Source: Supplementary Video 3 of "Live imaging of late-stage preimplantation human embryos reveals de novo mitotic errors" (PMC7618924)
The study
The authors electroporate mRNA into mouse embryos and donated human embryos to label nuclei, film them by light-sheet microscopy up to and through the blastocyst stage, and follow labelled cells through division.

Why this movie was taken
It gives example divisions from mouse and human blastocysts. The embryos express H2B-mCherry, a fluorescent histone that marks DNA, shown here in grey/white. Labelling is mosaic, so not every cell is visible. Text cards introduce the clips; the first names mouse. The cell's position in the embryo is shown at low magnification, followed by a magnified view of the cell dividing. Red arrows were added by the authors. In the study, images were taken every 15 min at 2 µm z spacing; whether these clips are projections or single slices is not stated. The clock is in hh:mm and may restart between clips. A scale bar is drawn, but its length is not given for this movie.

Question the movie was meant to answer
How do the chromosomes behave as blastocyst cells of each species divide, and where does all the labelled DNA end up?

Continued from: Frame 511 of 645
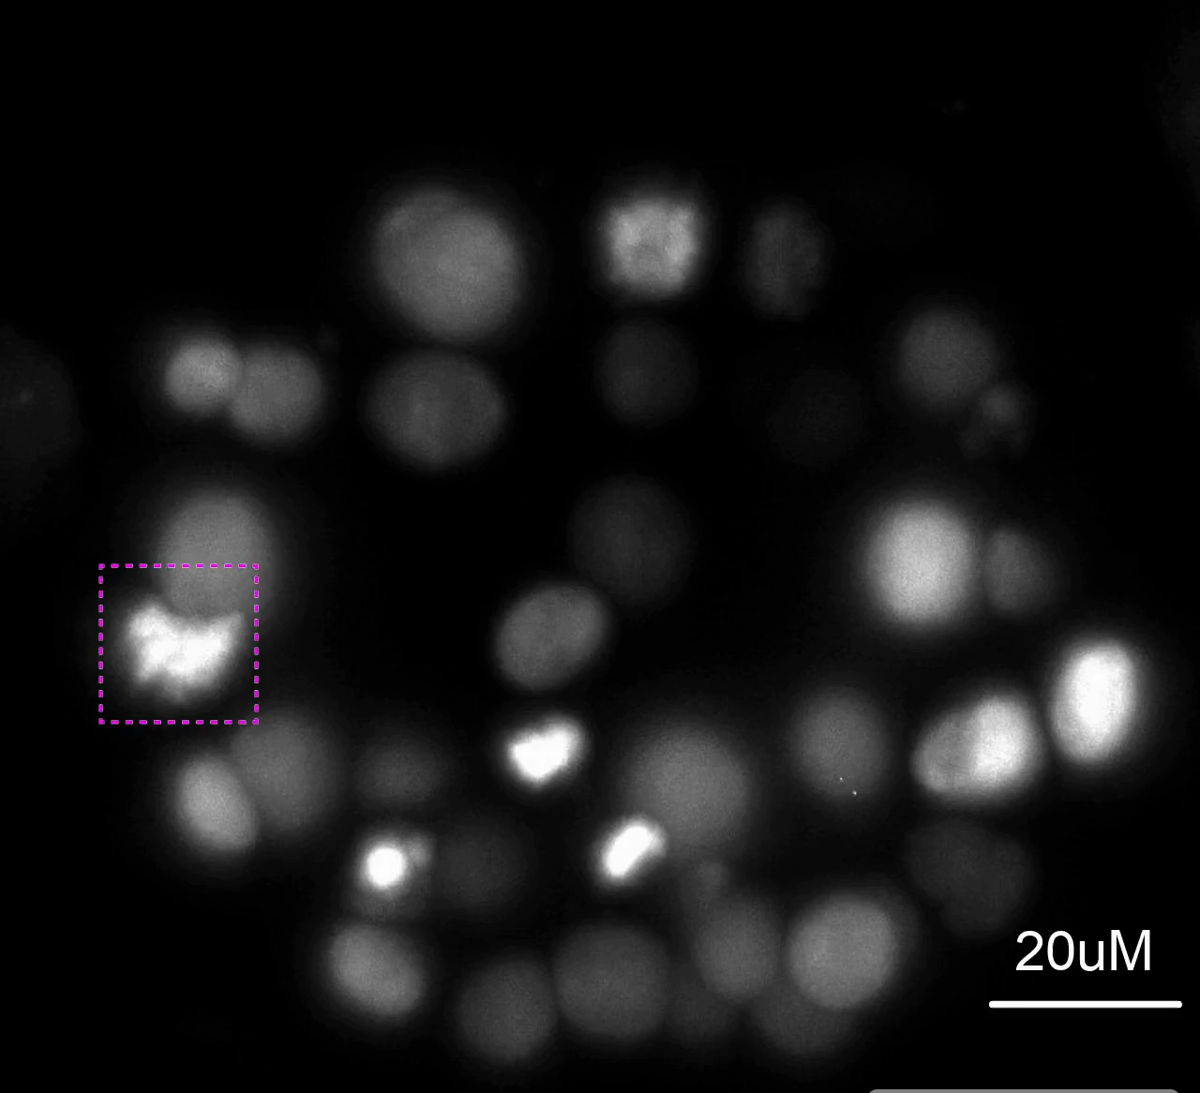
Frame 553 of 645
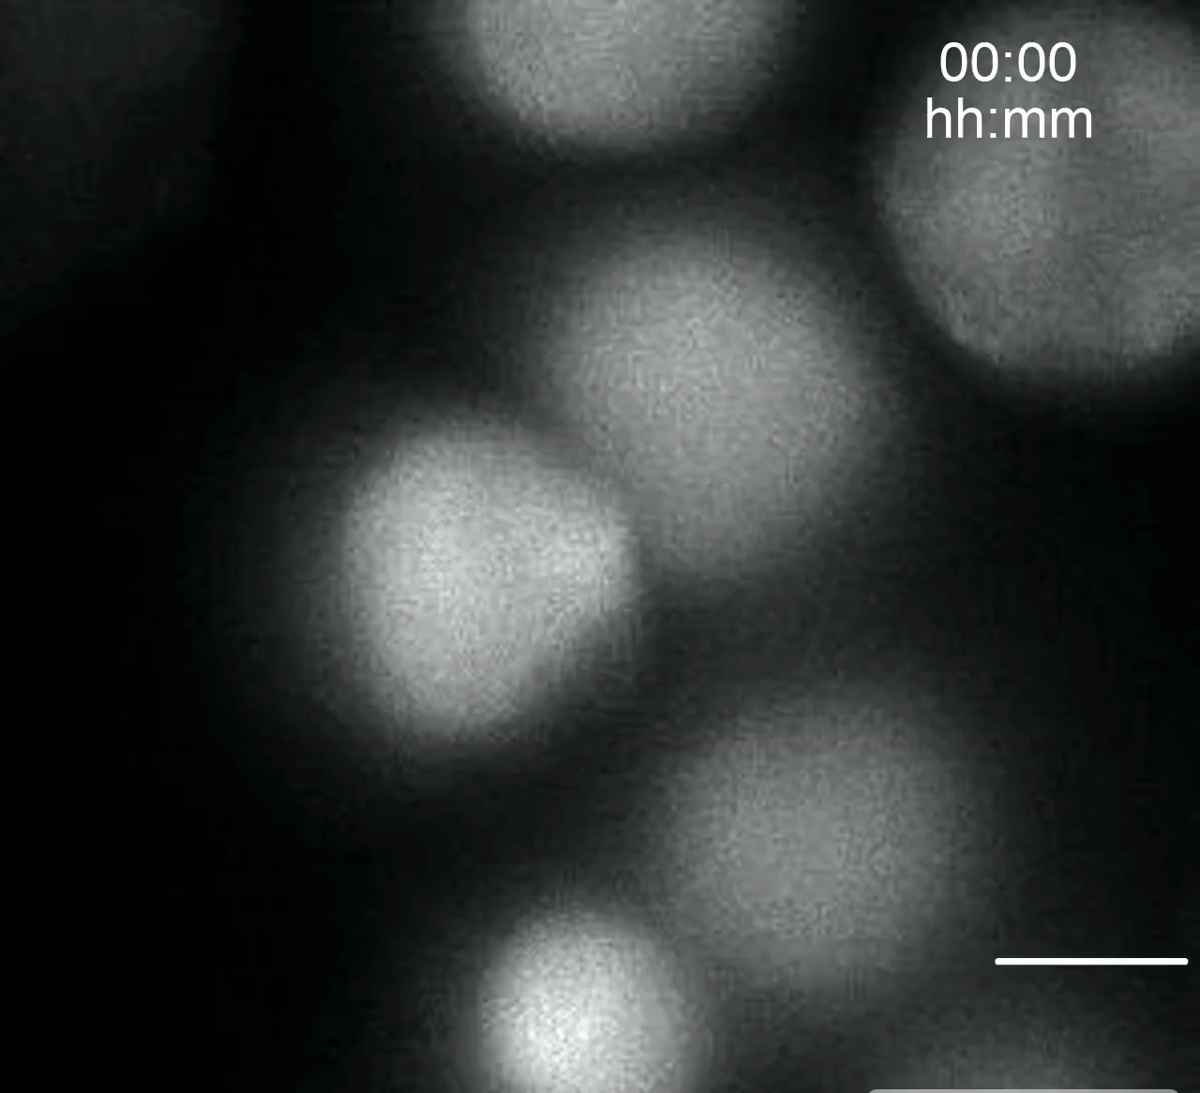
The human cell is in interphase, because the magnified clip restarts its clock at 00:00, before the mitosis already shown. Its bright, somewhat smaller neighbour and dimmer surrounding nuclei keep roughly the same arrangement, so this is most likely the boxed cell. Condensed chromosomes have not relaxed back into a nucleus.

H2B-mCherry is spread almost evenly through one rounded nucleus, so the envelope is probably intact and prophase has not visibly begun. The mouse nucleus had bright patches at this stage; human nuclei generally lack such prominent chromocentres, though soft focus could also hide texture. The nucleus tapers toward the neighbour it touches, perhaps from crowding or overlap.

This nucleus is about as wide as its larger neighbours, so size gives no hint of raised ploidy, unlike the mouse cell. No separate chromatin body is visible beside it. That baseline would favour any later stray DNA having arisen in this division, although a faint or out-of-plane micronucleus could be missed.

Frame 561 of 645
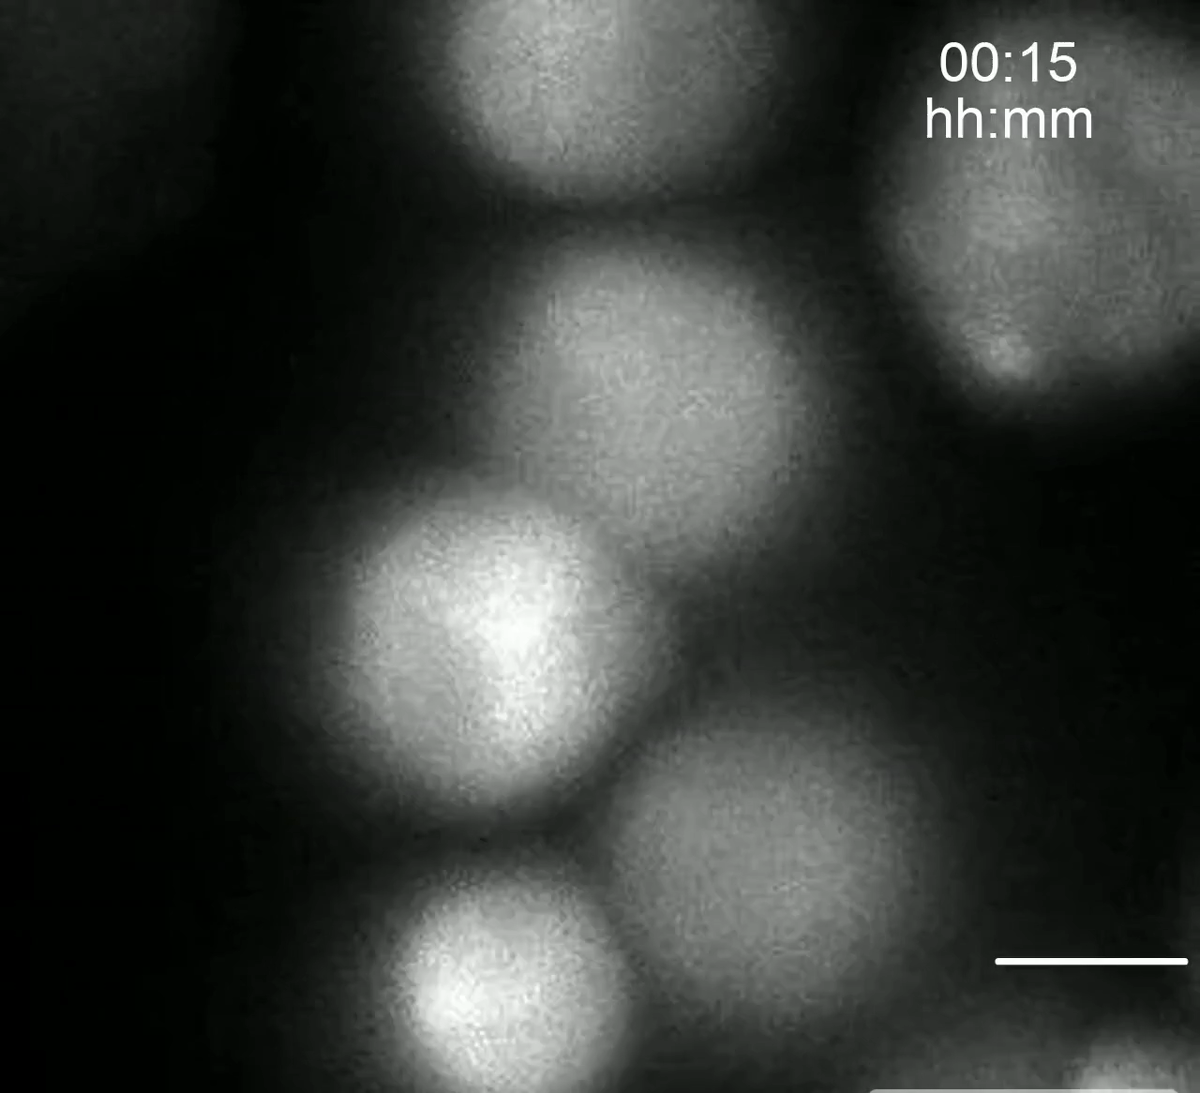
The human cell is still in interphase or, at most, starting prophase: its H2B-mCherry chromatin remains within one smooth-edged nucleus, with no separate chromosomes visible. The label is no longer even. A brighter band now runs through the side facing its neighbours, where chromatin could be starting to condense. However, the band is diffuse rather than thread-like, so a nuclear fold, a thicker region or a change in focus would fit too. A neighbouring nucleus has also gained a bright spot at its edge, so local brightening alone does not identify the cell about to divide.

The nucleus has lost its tapered corner and become rounder, so the taper was a temporary deformation, or the nucleus has turned. Several nuclei have shifted by a fraction of their width, in differing directions, which suggests local cell rearrangement as well as any whole-embryo drift.

No stray chromatin is visible beside this nucleus, so the baseline before division still looks clean.

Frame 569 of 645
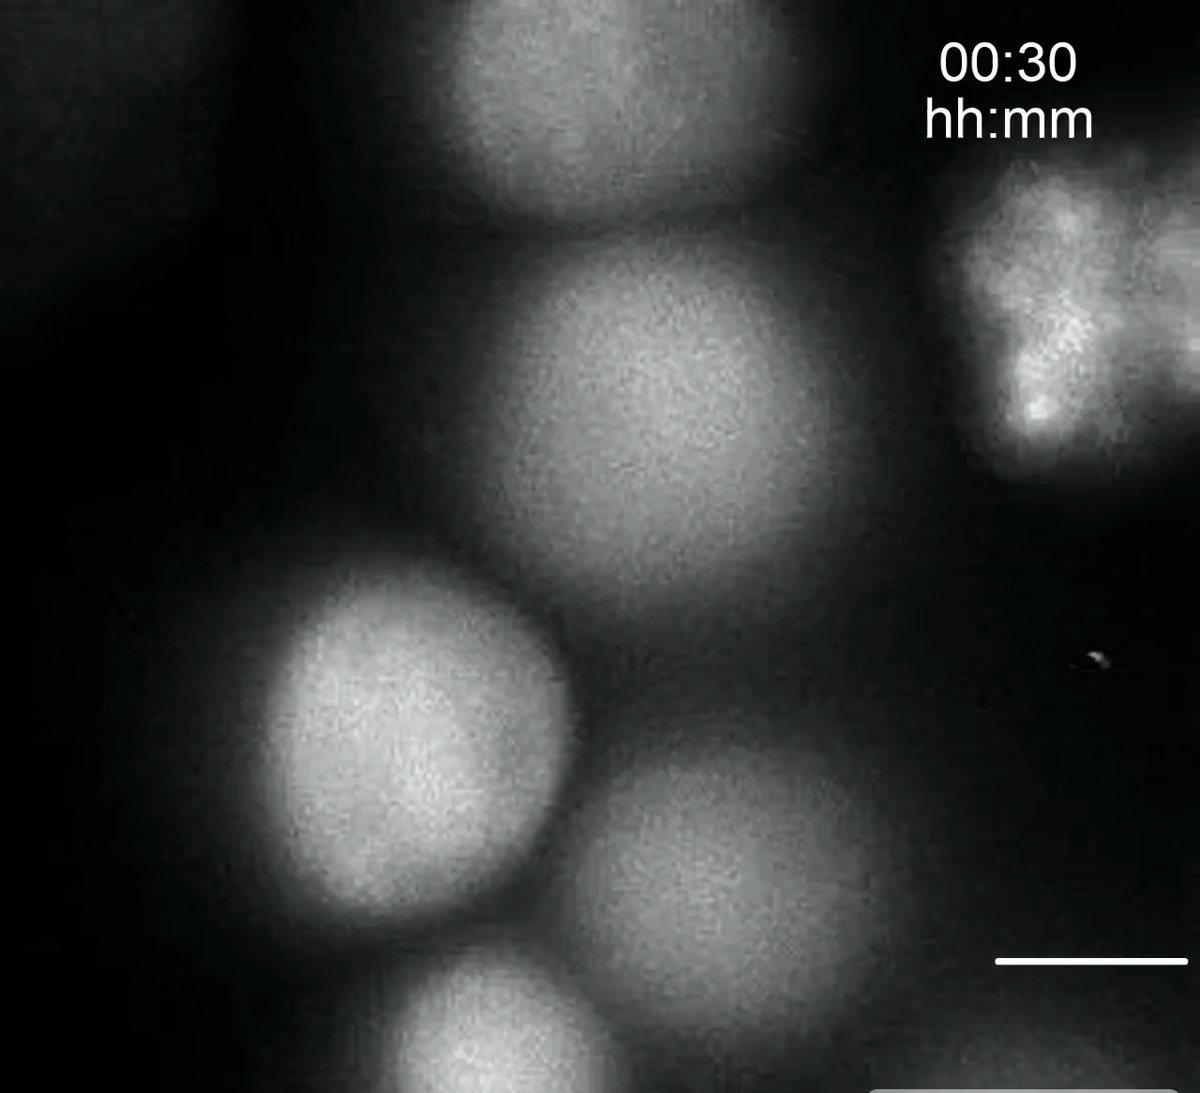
A different human blastocyst cell has entered mitosis first: the neighbour that showed a bright spot at its nuclear edge. Within 15 min its smooth H2B-mCherry nucleus becomes a ragged, brighter, notched mass, as expected when chromosomes compact and the nuclear envelope breaks down. Prometaphase is most likely. Paired slabs could suggest anaphase, but reaching it so fast is unlikely, and part of the cell lies outside the field, so lagging cannot be judged.

The cell we have been following remains in interphase. Its bright band fades into more even chromatin, so the earlier hint of prophase now looks wrong; a fold or focal change fits better. It may not be the boxed cell, since the newly mitotic neighbour is also a candidate.

Its nucleus shifts by roughly 40% of its width, farther than most neighbours, supporting local rearrangement, though its cause is unclear. A tiny new speck, well clear of the mitotic chromatin, cannot be assigned to chromosomes.

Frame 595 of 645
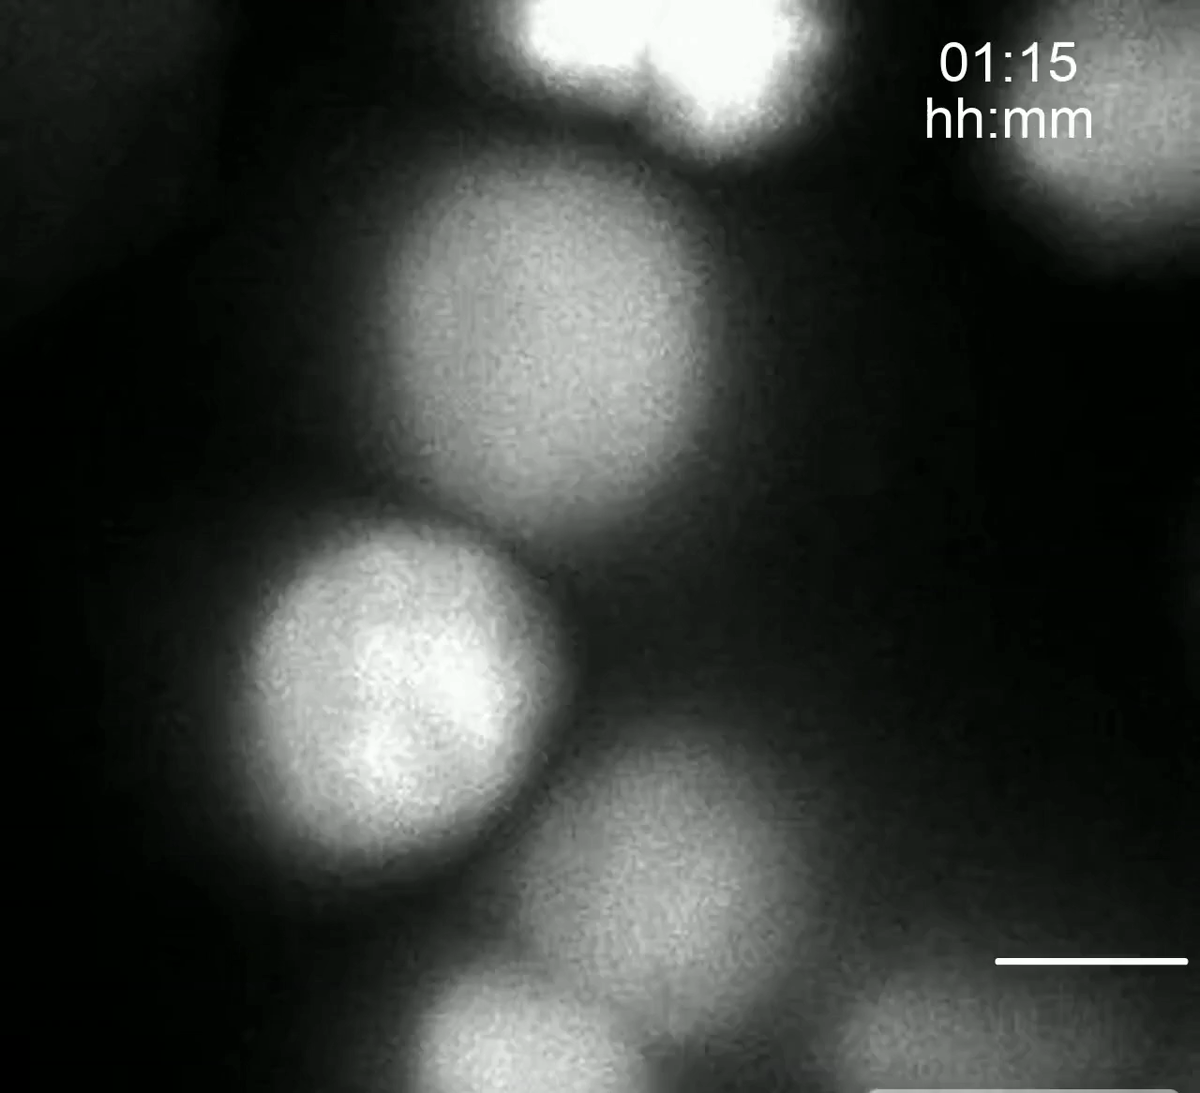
A second neighbour enters mitosis while the cell we have been following stays in interphase or edges toward prophase. By 00:45 the neighbour's smooth nucleus has become a ragged, bright mass, as expected when chromosomes compact and the envelope breaks down. It brightens further and is two-lobed by 01:15; that could be a notched prometaphase ring, a bent plate or early anaphase, since saturation and the field edge hide much of it.

The first mitotic cell narrows to a compact bar by 01:00, perhaps the end of a metaphase plate, then is lost from view. The smooth nucleus nearby at 01:15 is probably another cell, being too large and decondensed for a daughter formed so quickly.

In the followed cell, H2B-mCherry becomes patchier, evens out at 01:00, then forms stronger bright zones. Condensation may be starting, but this fluctuation and the intact smooth edge keep prophase unproven. Specks appear and vanish without touching any chromatin, so they are not evidence of lost DNA.

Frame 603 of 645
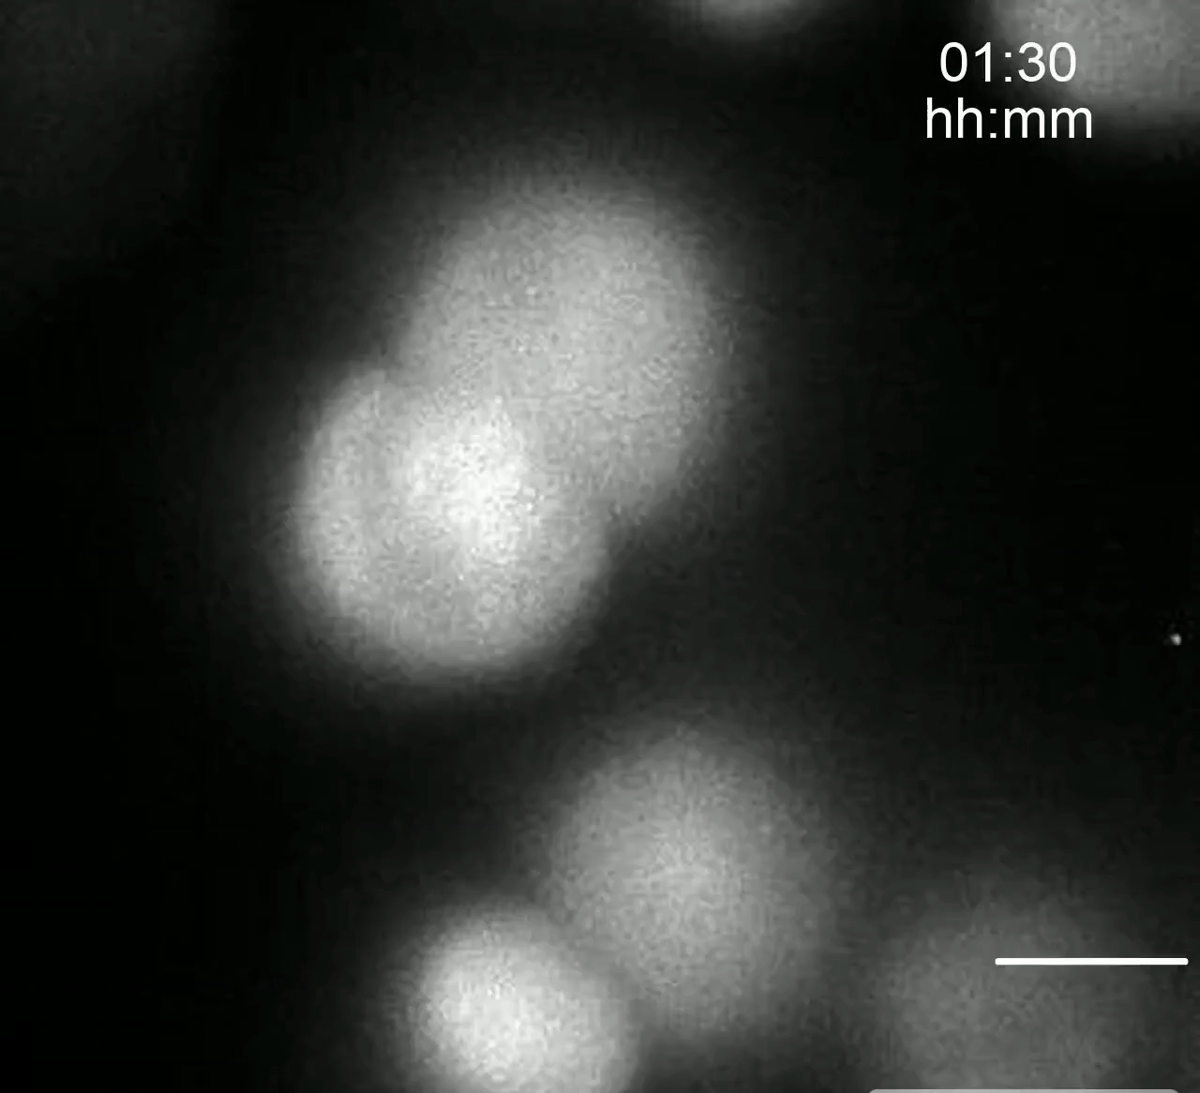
The followed human cell is still in interphase or, at most, early prophase: its H2B-mCherry chromatin stays within one smooth-edged nucleus, with no separate chromosomes. Its strong bright zones at 01:15 have given way to one diffuse patch, and the rest of the nucleus is dimmer. That patch lies largely where the nucleus now overlaps its upper neighbour, so summed signal may contribute. This weakens my earlier suggestion that condensation was beginning.

Within 15 min the nucleus moves about half its width toward that neighbour, which barely shifts, so whole-embryo drift alone cannot explain it. Cell rearrangement or cytoskeletal movement of the nucleus within its cell could. Both outlines remain traceable, so the nuclei probably lie at different depths rather than fusing.

The bright, two-lobed mitotic neighbour is gone from view, leaving only the edge of a dimmer body nearby. It may have divided or moved, so its segregation cannot be judged. No stray chromatin is evident beside the followed nucleus.

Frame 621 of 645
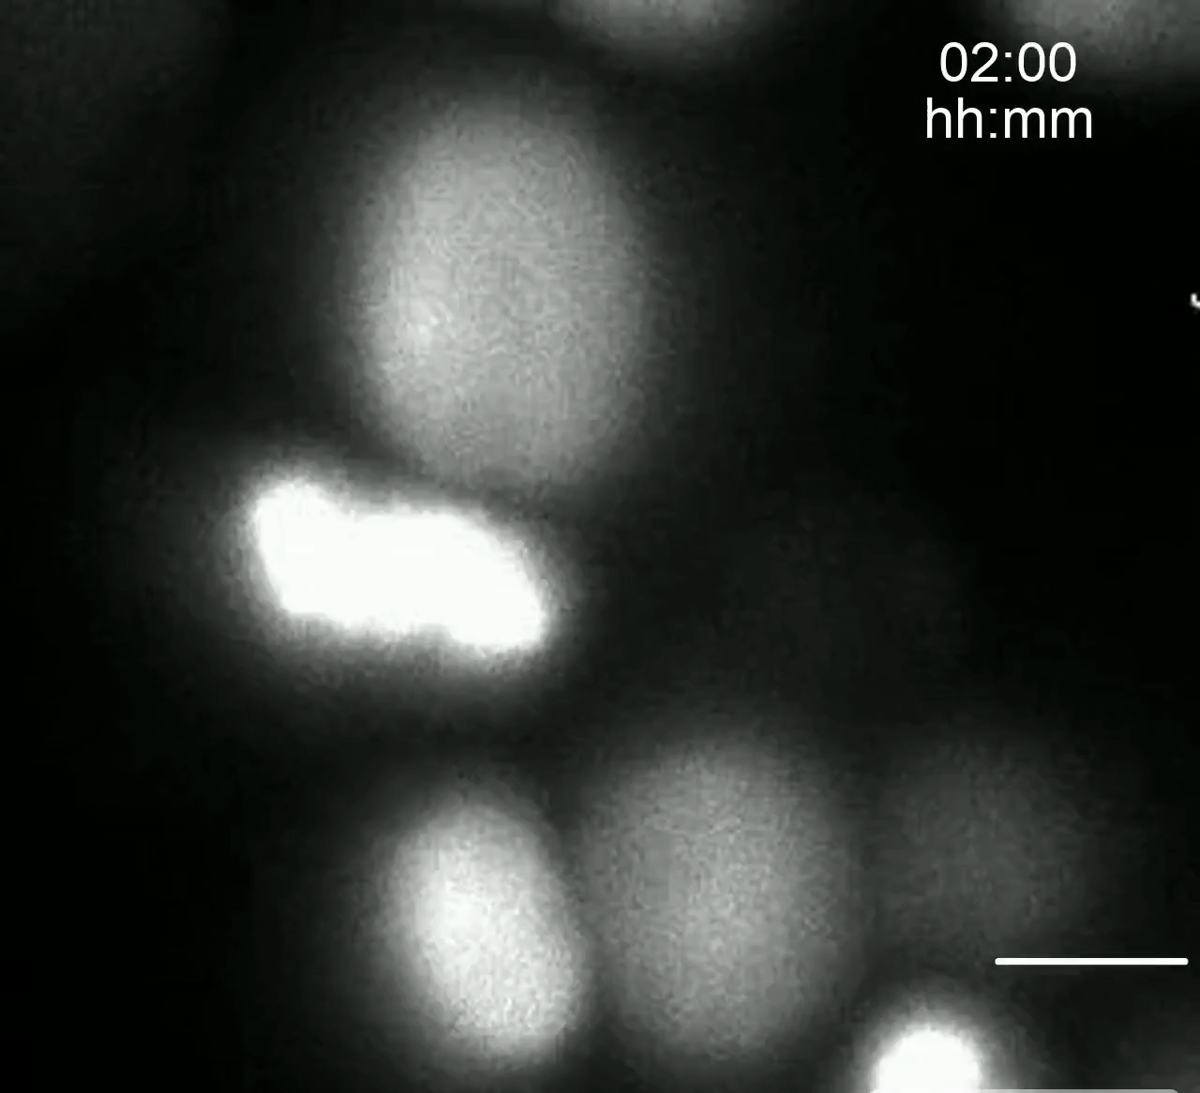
The followed human cell enters mitosis and gathers its chromosomes into a plate within about 30 min. By 01:45 its smooth nucleus has become a ragged, saturated H2B-mCherry mass, so condensation and probably envelope breakdown fall within one sampling step. Its notch faces the upper neighbour's nucleus, closely matching the boxed cell at low magnification; this largely settles my doubt about its identity.

The notch fits a prometaphase horseshoe, although chromatin moulded around the neighbour would look similar. By 02:00 a straighter, narrower bar remains, probably a metaphase plate seen nearly edge-on after kinetochores and chromokinesins drew chromosomes to the spindle equator. The unlabelled spindle should lie across it, with one pole toward the upper neighbour, whose nucleus has moved clear, perhaps partly displaced by mitotic rounding.

The mouse cell also formed a band quickly but then delayed, so early speed does not predict accuracy. No chromosome is visibly off the plate, though saturation could hide one, and lagging cannot be judged before anaphase.

